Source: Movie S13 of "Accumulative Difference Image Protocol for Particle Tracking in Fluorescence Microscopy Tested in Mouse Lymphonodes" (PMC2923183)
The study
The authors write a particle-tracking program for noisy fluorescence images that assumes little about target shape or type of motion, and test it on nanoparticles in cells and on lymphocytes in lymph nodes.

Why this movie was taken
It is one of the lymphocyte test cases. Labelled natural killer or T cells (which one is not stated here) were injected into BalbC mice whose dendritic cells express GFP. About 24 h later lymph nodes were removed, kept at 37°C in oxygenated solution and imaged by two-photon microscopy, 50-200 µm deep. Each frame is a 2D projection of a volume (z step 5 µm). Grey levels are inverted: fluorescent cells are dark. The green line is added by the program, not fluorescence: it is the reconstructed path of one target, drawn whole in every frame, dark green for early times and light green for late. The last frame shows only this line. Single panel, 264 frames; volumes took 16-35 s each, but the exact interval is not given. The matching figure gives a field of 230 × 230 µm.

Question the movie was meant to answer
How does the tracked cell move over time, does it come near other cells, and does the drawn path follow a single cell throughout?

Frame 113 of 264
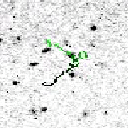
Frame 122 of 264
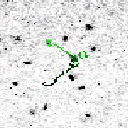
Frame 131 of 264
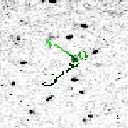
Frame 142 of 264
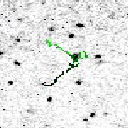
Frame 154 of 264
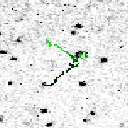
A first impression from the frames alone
A lymphocyte turns back and retraces almost the same route. Seen: the cell crawls obliquely upward about 40 µm from frame 106 to 136, becomes compact, then returns about 45 µm by frame 162. The outward and return positions lie within a few µm of each other. The notes describe the legs separately and do not join them. Neither leg is slow, so this is a reversal at full pace rather than local probing. The third cell above the tangle made a shorter out-and-back of about 20 µm at frames 17-60. Established: lymph node T cells crawl along stromal fibres. Inference: retracing suggests a narrow permitted track, or a rear that became the new front without the cell leaving its channel. Free random turning would rarely give this.

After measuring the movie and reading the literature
Lymph-node lymphocyte turns back along its own path
In a flattened movie of a mouse lymph node, one labelled lymphocyte crawled about 40 µm, turned round within a few frames, and crawled back along nearly the same route; why it did so was not tested.

What cannot be tested comes first. The movie is a summed 2D projection without a stromal label, so neither depth, nor a fibre, nor a swap of front and rear can be checked.

The observation itself holds. A lymphocyte the authors did not track appears in the lower left at frames 99-100, crawls obliquely upward, nearly pauses at 114-121, turns at 134-136, crawls back, and fades at 166-170 where it appeared. Each leg is about 25 px, 43-46 µm on the stated scale. The return lies on average 0.86 px, at most 1.7 px, from the outward route, and both legs bend to the same side. Subtracting a linear drift, estimated from one slow cell, gives 0.2-0.3 px; 3 of 12 slow tracks over five movies do not share its direction.

The reader's main refutation, a second cell making the return, is not what the frames show: one blob goes through the turn, and both neighbours stay separate. The other, different depths, stays open. Entry and exit coincide, but the return is brighter at 8 of 9 matched positions.

How common is it? A search that does recover this event finds 2 clear cases in 14 testable tracks here: this one, and a 10-12 px trip turning at frame 40 beside an approaching neighbour. It finds 0 of 11 in four other movies. S12 is the same recording.

Does retracing imply a track? Any cell that reverses and runs straight will overlap its route. Path pieces launched from the same apex at exactly the same heading matched the overlap in 0.4-2.8% by mean distance and 2-11% by maximum; with 30 degrees of freedom, 0-1% and 0.2-2.2%. These pieces overlap, come from few tracks and may include this cell's own, and the event was picked for retracing. The figures are therefore optimistic. I give a fixed local route 0.5, a chance straight return 0.35.

The paper plots only the tracked target's loops. Nearest in print, lung T cells go back and forth, while node T cells as a population show no such peak. What is left as new is one measured example in a node. Two likely relevant papers could not be opened. This is a clean but single case of a known kind of movement.

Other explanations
(1) Sharp free turn, then a nearly straight run that overlaps by chance: about 0.35. For: nearly straight legs, up to 11% by maximum distance with exact heading, post-hoc choice. Against: shared bend.
(2) Legs at different depths that coincide in projection: about 0.1. For: return brighter at 8 of 9 matched positions, sum projection. Against: same entry and exit position.
(3) A second cell makes the return leg: about 0.04. Against: one continuous blob through frames 131-148, and the other bright cell, at (46,125) from frame 144, stays separate to 168; a faint neighbour near (30,110) is also separate.
(4) Tissue drift: about 0.01; slow tracks move at most about 0.05 px/frame, the cell 0.7-0.9.
(5) A signal or contact at the apex caused the turn: untestable, and compatible with either (1) or the best explanation. The second cell turned beside an approaching neighbour; no labelled cell is seen at the focal apex.

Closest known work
Nearest: PMC10672806 (Thompson 2023; keyword passages opened). Lung T cells show a peak of turning angles near 160-180 degrees ('back and forth'); naive T cells in lymph nodes do not. Same: near-180-degree reversal. Different: turning angles over populations, not overlap of routes. Left as new: only a single clear long example, in a node, with the overlap measured; it does not contradict a population result, and our cell type (NK or T) is unknown.
PMC5647329 (Mrass 2017; keyword passages opened): T cells in inflamed lung move back and forth for tens of minutes; straight migration guided by vasculature. Different tissue; route overlap not seen in what I read.
PMC10243635 (opened by keyword, a check, only references returned; abstract): random walks on the conduit network, which would allow retracing an edge.
PMC4334969 (opened by keyword): node CD8 T-cell statistics and drift; no retracing passage found.
PMC2692293 and PMC2137912 were tried and could not be opened; they may already report it.

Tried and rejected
Identity swap at the apex: not seen in the frames. S12 as a repeat: same recording. First automatic search missed the focal event, so its negatives were discarded; a looser linker recovered it before negatives were counted. Its path pieces are still those used for the null in a check, a limitation. Candidate at frame 221: legs up to 3.5 px apart in a cell cluster, likely swap, not counted. A check failed with an error and a check returned nothing. Links before frame 98 and after 166 in a check are unreliable and unused. A simulated persistent random walk and a null without the focal cell were not run.

